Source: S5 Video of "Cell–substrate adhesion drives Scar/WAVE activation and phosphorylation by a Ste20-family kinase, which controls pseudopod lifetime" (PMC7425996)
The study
The authors ask what phosphorylation of Scar/WAVE, part of a five-protein complex that promotes Arp2/3-driven actin protrusion, does in moving cells. They use Dictyostelium amoebae and mammalian cells.

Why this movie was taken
It compares the Scar complex in cells carrying different versions of Scar. All cells lack their own Scar, and their Nap1 (another complex member) is replaced by a single copy of EGFP-Nap1 (green), which reports where the complex is. Four labelled panels, left to right: Scar- (no Scar added back; in the label, not the caption), Scar-/ScarWT (normal Scar), Scar-/ScarS8A (eight serines of the polyproline and V domains changed to alanine, so they cannot be phosphorylated) and Scar-/ScarS8D (the same serines changed to aspartate, to mimic phosphorylation). Dictyostelium cells migrate under agarose up a folate gradient; the gradient direction is not marked. AiryScan confocal, one frame every 3 s, printed clock 00:00 to 02:57 (min:s). Scale bar 10 µm.

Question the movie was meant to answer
Where is the Scar complex in each kind of cell, and how does its distribution change over time?

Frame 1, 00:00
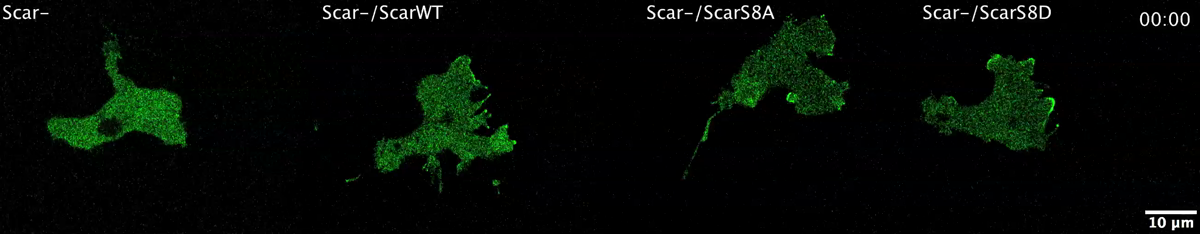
These amoebae crawl by pushing the membrane out with branched actin, which the Arp2/3 complex nucleates where the five-protein Scar/WAVE complex tells it to. From other work, the complex is mostly autoinhibited in the cytosol; active Rac binds and opens it at the membrane, exposing Scar's V domain and the rest of its Arp2/3-activating tail, and short-lived patches of complex then drive pseudopods. EGFP-Nap1 shows where the complex sits, though not directly whether it is active. The experiment asks whether phosphorylation of eight Scar serines is needed for recruitment, or instead tunes how large and long-lived the patches are.

Without Scar, Nap1 stays spread through the cytosol, excluded from a rounded compartment (nucleus or vacuole), and the close-up shows no continuous rim even at a broad, blunt edge; this cell's lobes therefore probably rely on blebs or another Arp2/3 activator. Normal Scar gathers Nap1 into small patches at the tips of several narrow projections along one side. The unphosphorylatable S8A cell, trailing a long tail, concentrates it in a short, bright patch on one lobe, and the phosphomimetic S8D cell in arcs capping separate protrusions. Both mutants thus already recruit the complex, so neither change abolishes localisation; one frame cannot reveal patch lifetime.

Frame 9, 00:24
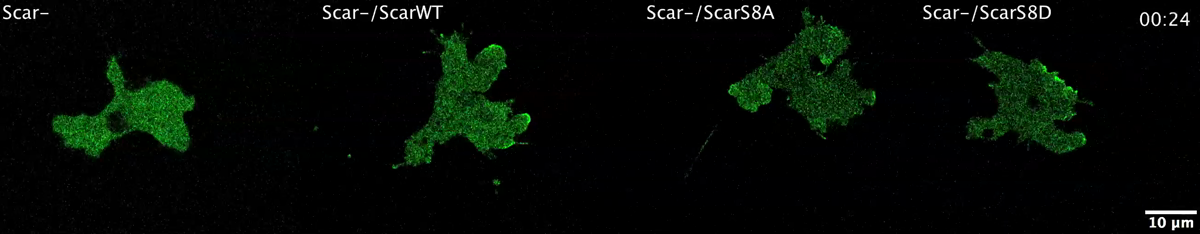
Cells with Scar keep rebuilding their leading edge because complex patches assemble, push and disperse within seconds, while cytosolic Nap1 remains available for new ones. In the normal-Scar cell, an arc on one lobe has gone by 00:09 as patches line the advancing edge among the narrow projections. From 00:15, Nap1 caps two new pseudopods and stays at their tips as they extend through 00:24, as expected if the complex is driving Arp2/3-based actin growth there.

The S8A cell loses its first patch within 3 s, makes several patches around the same lobe, and at 00:12 builds a band about 6 µm long along the lobe's front, which shrinks to a tip patch that lasts to 00:24. Its rear rounds up, leaving the thin tail behind. The S8D cell loses Nap1 from one protrusion, which narrows to a spike, and builds a long, broken band along a neighbouring edge. Both mutants can therefore recruit and release the complex; any lifetime difference needs more events.

The Scar-null cell barely changes shape and forms no patch, consistent with Nap1 needing Scar for edge recruitment.

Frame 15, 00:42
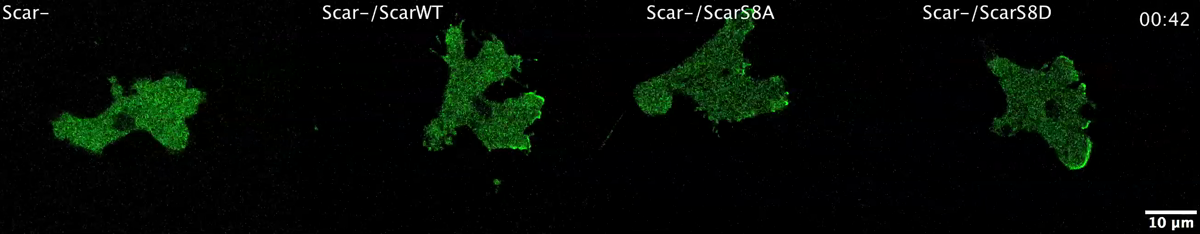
Each Scar-containing cell moves the complex from spent protrusions to growing ones, and protrusions seem to swell or stall with it. In the normal-Scar cell, one lobe loses its Nap1 cap by 00:33 and is left blunt with thin spikes, while its neighbour re-forms a cap by 00:39 that then breaks into patches at 00:42.

The S8D cell sheds its long band within about 6 s. From 00:33 it caps another lobe; the cap dims, then becomes a thick, continuous arc as the lobe expands, probably because local activation keeps recruiting complex while Arp2/3 actin pushes. Its neighbouring projections carry only short patches.

The S8A cell outlines a small protrusion in the cleft between two lobes at 00:33; the patch shrinks to a remnant by 00:42, while Nap1 gathers at another lobe's tip. Its whole-cell shift, tail included, is too fast for crawling and probably reflects field movement.

The Scar-null cell retracts its thin projection to a stub, still without patches. Patch lifetimes still overlap too much to rank the mutants.

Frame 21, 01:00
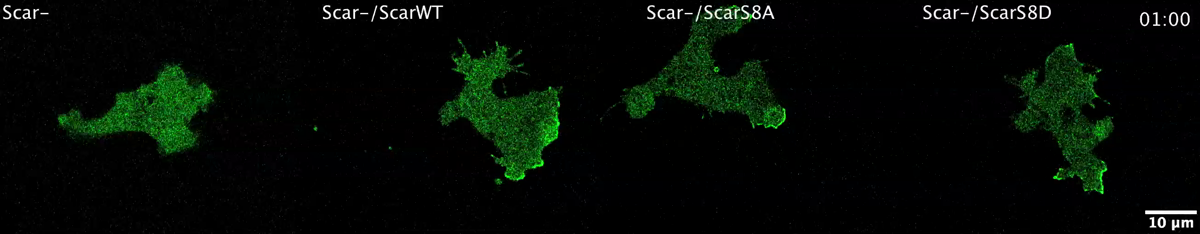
Scar complex patches break up and re-form along an edge, and in the normal-Scar cell this remodelling joins separate pseudopods into one broad front. Nap1 forms a continuous arc around one lobe at 00:45, but within 6 s only a side patch and caps on two tiny buds remain. New patches then spread between the lobes, the concave edge fills outward, and by 01:00 a patchy band lines the front. Probably active Rac and new actin spread sideways while older patches disperse.

The S8D cell keeps its cap while the lobe lengthens until about 00:48. The cap then fragments, and the lobe splits into small projections with Nap1 at their tips. The S8A cell holds Nap1 at one lobe tip from 00:45 to 01:00, despite fluctuations, and the tip advances about 4 µm with the body following. A neighbouring projection loses its weaker patch, and another arm, partly hidden by the panel label, carries changing edge patches. S8A can therefore sustain recruitment at one site while losing it at others, and S8D recruitment can be lost too.

The Scar-null cell slims its rear and shifts slightly forward without patches, so slow shape change does not require visible Nap1 recruitment.

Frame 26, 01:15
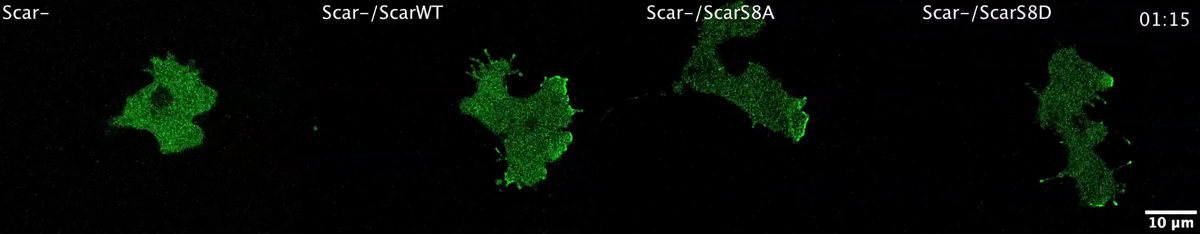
Scar patches in the normal-Scar cell burn out and are replaced within seconds, so the broad front of 01:00 proves transient. By 01:03 its Nap1 band breaks into patches on small points, and by 01:06 most have faded and notches separate the projections. At 01:09 Nap1 outlines a new bud, which swells into a rounded lobe by 01:12. By 01:15 arcs edge both this lobe and its widening neighbour, probably because fresh Rac activation recruits complex from the cytosol.

The S8A cell instead keeps Nap1 at the same lobe tip, now about 30 s in all, and the tip advances almost 5 µm while the rear swelling shrinks toward the body. The S8D cell's tip cap re-forms from fragments, broadens to a band about 10 µm long by 01:09 and then weakens; another lobe gains and largely loses an edge band, while thin spikes carry Nap1 dots. This S8D tip has carried Nap1, though in changing fragments, since 00:33, so supplying one lobe for half a minute is not special to S8A. The S8A cap so far differs more in staying in one piece.

The Scar-null cell draws in its tail without patches, probably by myosin contraction.

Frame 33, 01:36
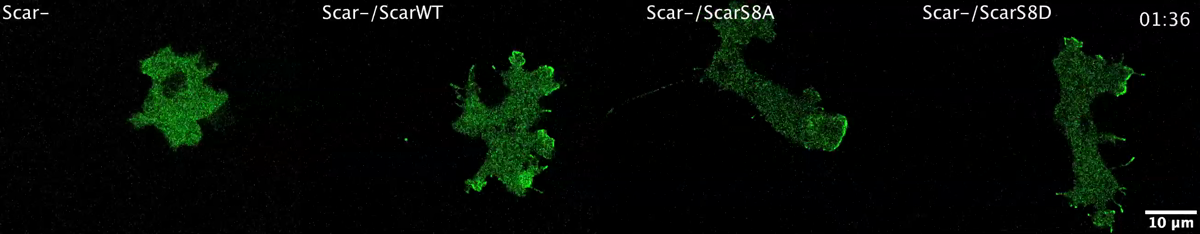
The normal-Scar cell's front breaks into competing pseudopods as Scar complex gathers on several separate edges, while the S8A cell supplies mainly one. In the normal-Scar cell, the arcs shrink to side patches by 01:21 and one lobe narrows to a small hook. Nap1 then caps a corner and a new bud at 01:24. By 01:30 it edges several separate lobes; the former hook swells into a round lobe with an almost continuous rim by 01:33, probably through renewed Rac activation.

The S8A cell holds a Nap1 cap throughout, now about 50 s at this tip. The cap broadens around a squarer lobe that advances about 8 µm as the body follows. Its other arm, partly behind the panel label, gains a short edge patch at 01:21 that fades by 01:33, so S8A recruitment lasts at one site and is brief at another.

The S8D cell's lower lobe is left with small dots after its half-minute of recruitment, so the S8A cap has now outlasted it. Its side projection dims and thins into spikes by 01:30, then regains a cap by 01:36, so phosphomimetic Scar can still be re-recruited.

The Scar-null cell absorbs most of its tail without patches.

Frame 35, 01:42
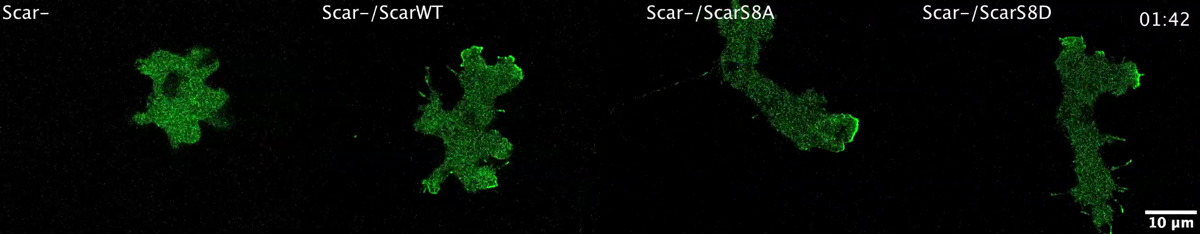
Pseudopods in the normal-Scar cell pass through recruitment, swelling and release out of step, so the front stays divided. One lobe broadens as Nap1 spreads into a nearly continuous arc at 01:39, then the arc breaks into side patches by 01:42. Its neighbour, almost fully rimmed at 01:33, keeps only a small patch at 01:39 and almost none by 01:42, yet stays rounded, probably because existing actin supports it briefly after the complex leaves. The cell's sudden sideways jump is field movement, as nearby debris shifts with it.

The S8A cell keeps its cap, now about 57 s at this tip, as a bright, continuous band while the lobe inches forward. A side bulge without Nap1 flattens, consistent with one dominant pseudopod.

The S8D cell gathers Nap1 from patches into a compact tip cap as that projection extends slightly; its spikes along the flank barely change. The Scar-null cell remains patch-free and nearly static.

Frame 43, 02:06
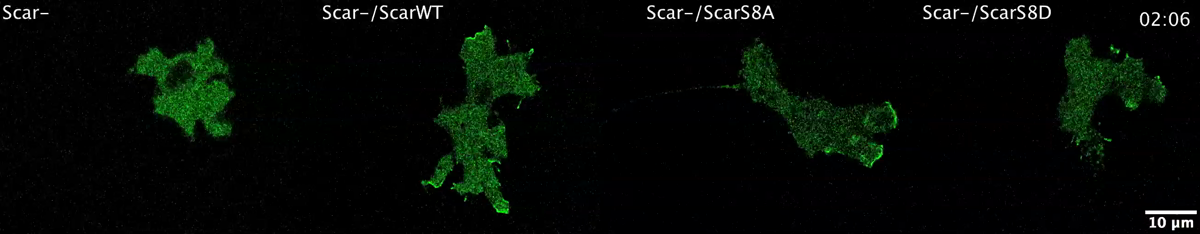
The S8A cell splits its single large cap into two, probably because local inhibition or loss of active Rac breaks one recruitment zone into two that each sustain themselves. The cap is still a continuous arc at 01:45, then breaks into patches around a notch by 01:51. By 01:57 two lobes each carry a Nap1 arc, and both keep one through 02:06 as the cleft deepens; the older arm, bare of Nap1, withdraws about 5 µm and becomes the rear. This revises the earlier "one dominant pseudopod": S8A patches can divide, yet recruitment at this front has persisted for over 80 s.

The normal-Scar cell also feeds several lobes at once: one at each end keeps Nap1, in weaker and changing patches, for most of this interval. A side lobe loses its patch by 01:57, another brightens at 01:54 and fades by 02:06, and small new projections gain patches by 02:00.

The S8D cell's tip cap fragments, spreads around a swelling lobe by 01:57, then shrinks to scattered patches. From 01:48 its rear retracts at least 13 µm, probably by myosin contraction, leaving clustered spikes.

The Scar-null cell withdraws one lobe and narrows another, without edge patches.

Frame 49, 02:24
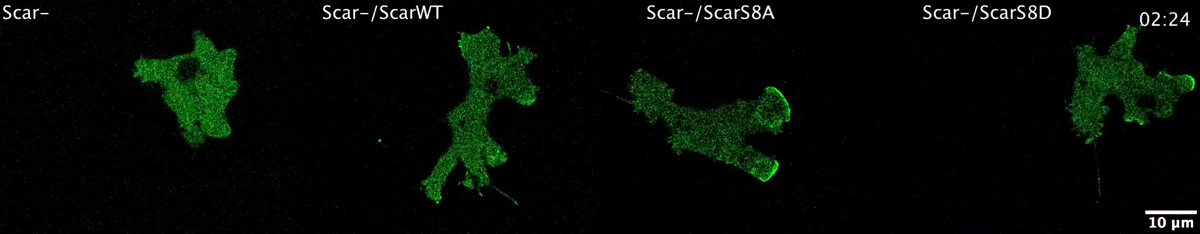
The S8A cell now drives two pseudopods at once, and neither loses its complex. Both daughters of the split keep a Nap1 cap throughout, about 27 s since 01:57, and the caps smooth into bright, continuous arcs as the cleft deepens and one lobe spreads into a fan by 02:24. Probably each arc sustains itself through Rac and actin feedback, with too little release to let one lobe win. The cell's fast backward shift until 02:15, tail included, is field movement rather than retraction.

The normal-Scar cell runs the opposite way: after about half a minute of recruitment its end lobes shed their caps, one collapsing to spikes and a thin fibre, and a side patch that brightens at 02:18 is gone by 02:24, leaving only small remnants.

The S8D cell, almost capless at 02:09, re-recruits Nap1 by 02:12–02:15 to several lobes. One extends a few micrometres before losing its cap by 02:24, while two others still carry patches about 4–5 µm long. S8D therefore still drives protrusion, with lifetimes that differ from lobe to lobe.

The Scar-null cell fills in a cleft without patches.

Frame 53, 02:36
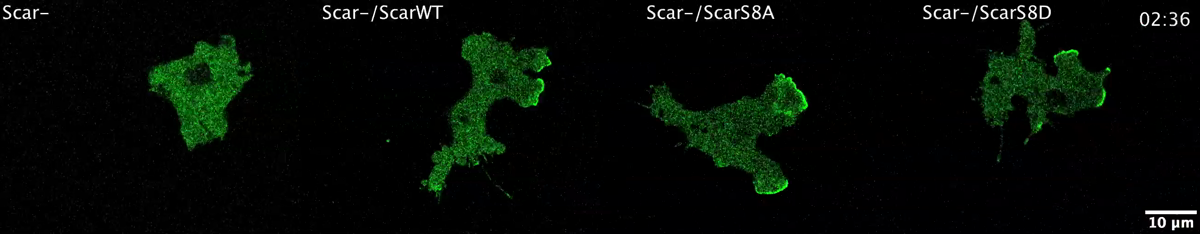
The S8D cell splits one pseudopod into two, much as the S8A cell did, so phosphomimetic Scar can also hold a large recruitment zone and divide it. Its tip cap stretches along the lobe's flank at 02:27 and wraps the widening lobe by 02:30. By 02:36 it has separated into two bright arcs on diverging lobes, with only a Nap1 dot on the spike between them, where active Rac has probably fallen. A small side bud outlined by Nap1 at 02:30 becomes a thin spike within 6 s, so briefer events continue. The cell's sideways shift, trailing fibre included, is field movement.

The S8A cell keeps both caps, now about 39 s after the split. Its lobes diverge as one cap roughens and the other moves to the outer edge, perhaps steering that lobe outward.

The normal-Scar cell, almost bare at 02:24, recruits Nap1 to one corner and then to two small lobes, replacing its lost front. The Scar-null cell forms small spikes without Nap1 patches.

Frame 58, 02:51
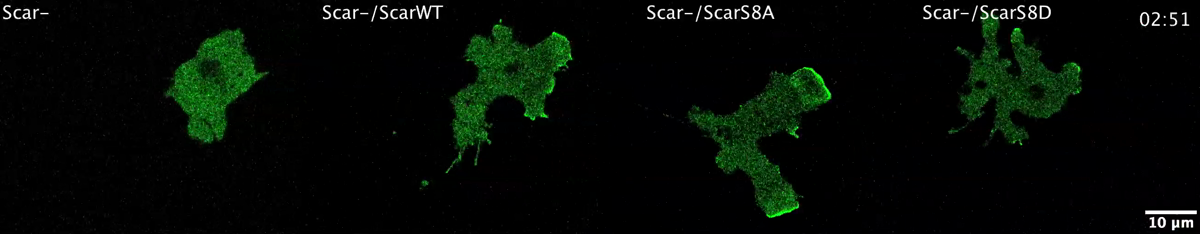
The S8D cell cannot keep its split front supplied with complex, whereas the S8A cell sustains both of its pseudopods. In the S8D cell, one daughter arc fragments by 02:39 and shrinks to a dot on a narrowing projection; the other holds a tip cap to 02:42, while a brief flank band also fades. By 02:51 only small tip patches remain, so the earlier idea that S8D can hold a large zone applies only for seconds here.

The S8A cell has kept both caps about 54 s since splitting. Its lobes lengthen apart and thin the body between them. Two side buds gain Nap1 at 02:45, and one of them has lost it by 02:51, so the same cell makes short-lived patches beside long-lived caps. Slow release of active complex would explain the caps, though Rac feedback could too, and the brief patches suggest that local conditions matter as well.

The normal-Scar cell closes the cleft between its two lobes as one cap breaks into spikes, then re-recruits Nap1 there by 02:48. A new bud, capped at 02:45, largely loses its cap by 02:51. Its rear leaves fibres and a fragment behind.

The Scar-null cell rounds its rear lobe without patches.

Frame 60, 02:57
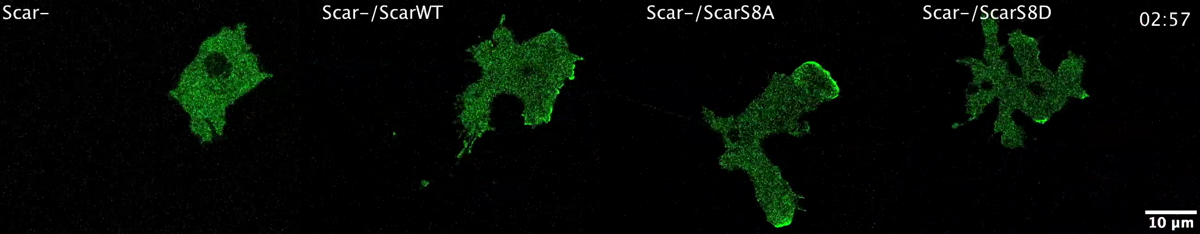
The Scar complex in the normal-Scar cell shifts along the front rather than staying on one lobe, and the edge fills in where it goes. The upper lobe loses most of its Nap1 arc by 02:54, keeping bright patches only at one flank. By 02:57 patches line much of that side, the notches between lobes have shallowed and the lower lobe has widened, probably because Arp2/3 actin grows at the newly recruited sites.

The S8A cell still has Nap1 on both pseudopods 60 s after the split, but unequally: one keeps a broad, bright arc, while the other's cap shrinks to a short tip patch as its lobe narrows. Its side bud loses the patch seen at 02:51. Unphosphorylatable complex can therefore still leave, and "too little release" was too strong.

The S8D cell gathers a fresh patch on a previously bare edge and widens one projection, while its older tip patches dwindle. The Scar-null cell shows no patches to the end. Persistence thus looks greatest in S8A, but from single cells.

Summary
Scar complex waiting in the cytosol is recruited to the membrane, probably by active Rac, where Arp2/3-branched actin pushes out a pseudopod; its release frees complex for new sites. In the normal-Scar cell, EGFP-Nap1 patches form, spread and vanish within seconds to tens of seconds. They fuse into a broad front by 01:00, divide it into competing lobes by 01:42, hold both end lobes for about half a minute, nearly disappear at 02:24, then line one flank at 02:57. The S8A cell first makes brief patches, but from 00:45 holds one cap that accompanies a lobe advancing about 26 µm by 02:06. This cap splits at 01:51–01:57, and both daughter pseudopods keep Nap1 to the end, one cap shrinking by 02:57. The S8D cell also builds large caps and supplies one lobe, in changing fragments, from 00:33 to 01:15; its later arcs (02:30–02:36) break up within seconds, leaving lobes that narrow or spikes with Nap1 dots. Without Scar, Nap1 stays cytosolic while the cell slowly changes shape and draws in its tail, probably using myosin contraction and other actin regulators.

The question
The movie partly answers it. Nap1 remains cytosolic without Scar (00:00–02:57) but reaches protrusion edges with normal, S8A or S8D Scar, so neither mutation prevents localisation. S8A recruitment is the most extensive and persistent: from 00:45, about 70% of its bright edge is still bright 6 s later, against about 20–35% in S8D and 10–30% in the normal cell, depending on threshold. When equal areas of brightest edge are compared over the whole movie, S8D and normal turn over alike (43% kept after 6 s) and S8A stays higher (63%). In the companion movie of Scar-/wasp- cells, S8A also ranks highest. This suggests that phosphorylation limits patch lifetime rather than enabling recruitment, as does the report that it follows activation and modulates the complex (PMC7781634). However, S8A patches also vanish (00:03, 01:33, 02:51), and each genotype here is one cell, so many measured lifetimes are needed.

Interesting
1. S8A daughter pseudopods coexist for a minute with bright, continuous caps. The normal cell also holds Nap1 on both end lobes (01:39–02:15), but in weaker, changing patches that are then lost. Slow complex release may weaken competition between fronts. Confidence is low to moderate, from one split. Test by imaging Nap1 with an active-Rac reporter through many splits, and measuring whether losing one cap strengthens the other.

2. Lobes that lose Nap1 sometimes stay rounded for a few seconds (normal Scar, 01:42) or narrow to spikes, some tipped with Nap1 dots (S8D, 02:36–02:51). Existing actin may outlast the complex, and spikes may be filopodia remodelled by formin or VASP. The sequence is visible; the mechanism is a guess. Test with F-actin, Arp2/3 and VASP markers, or formin loss.

3. The Scar-null cell reshapes its lobes and forms small spikes (02:36) without Nap1 patches. In other work, the remaining pseudopods of Scar-null cells need WASP, and blebbing increases (PMC5800805). I am confident about the absence of visible patches, but this movie does not show which route this cell uses. Test with WASP and F-actin reporters, and by inhibiting Arp2/3 or myosin II.

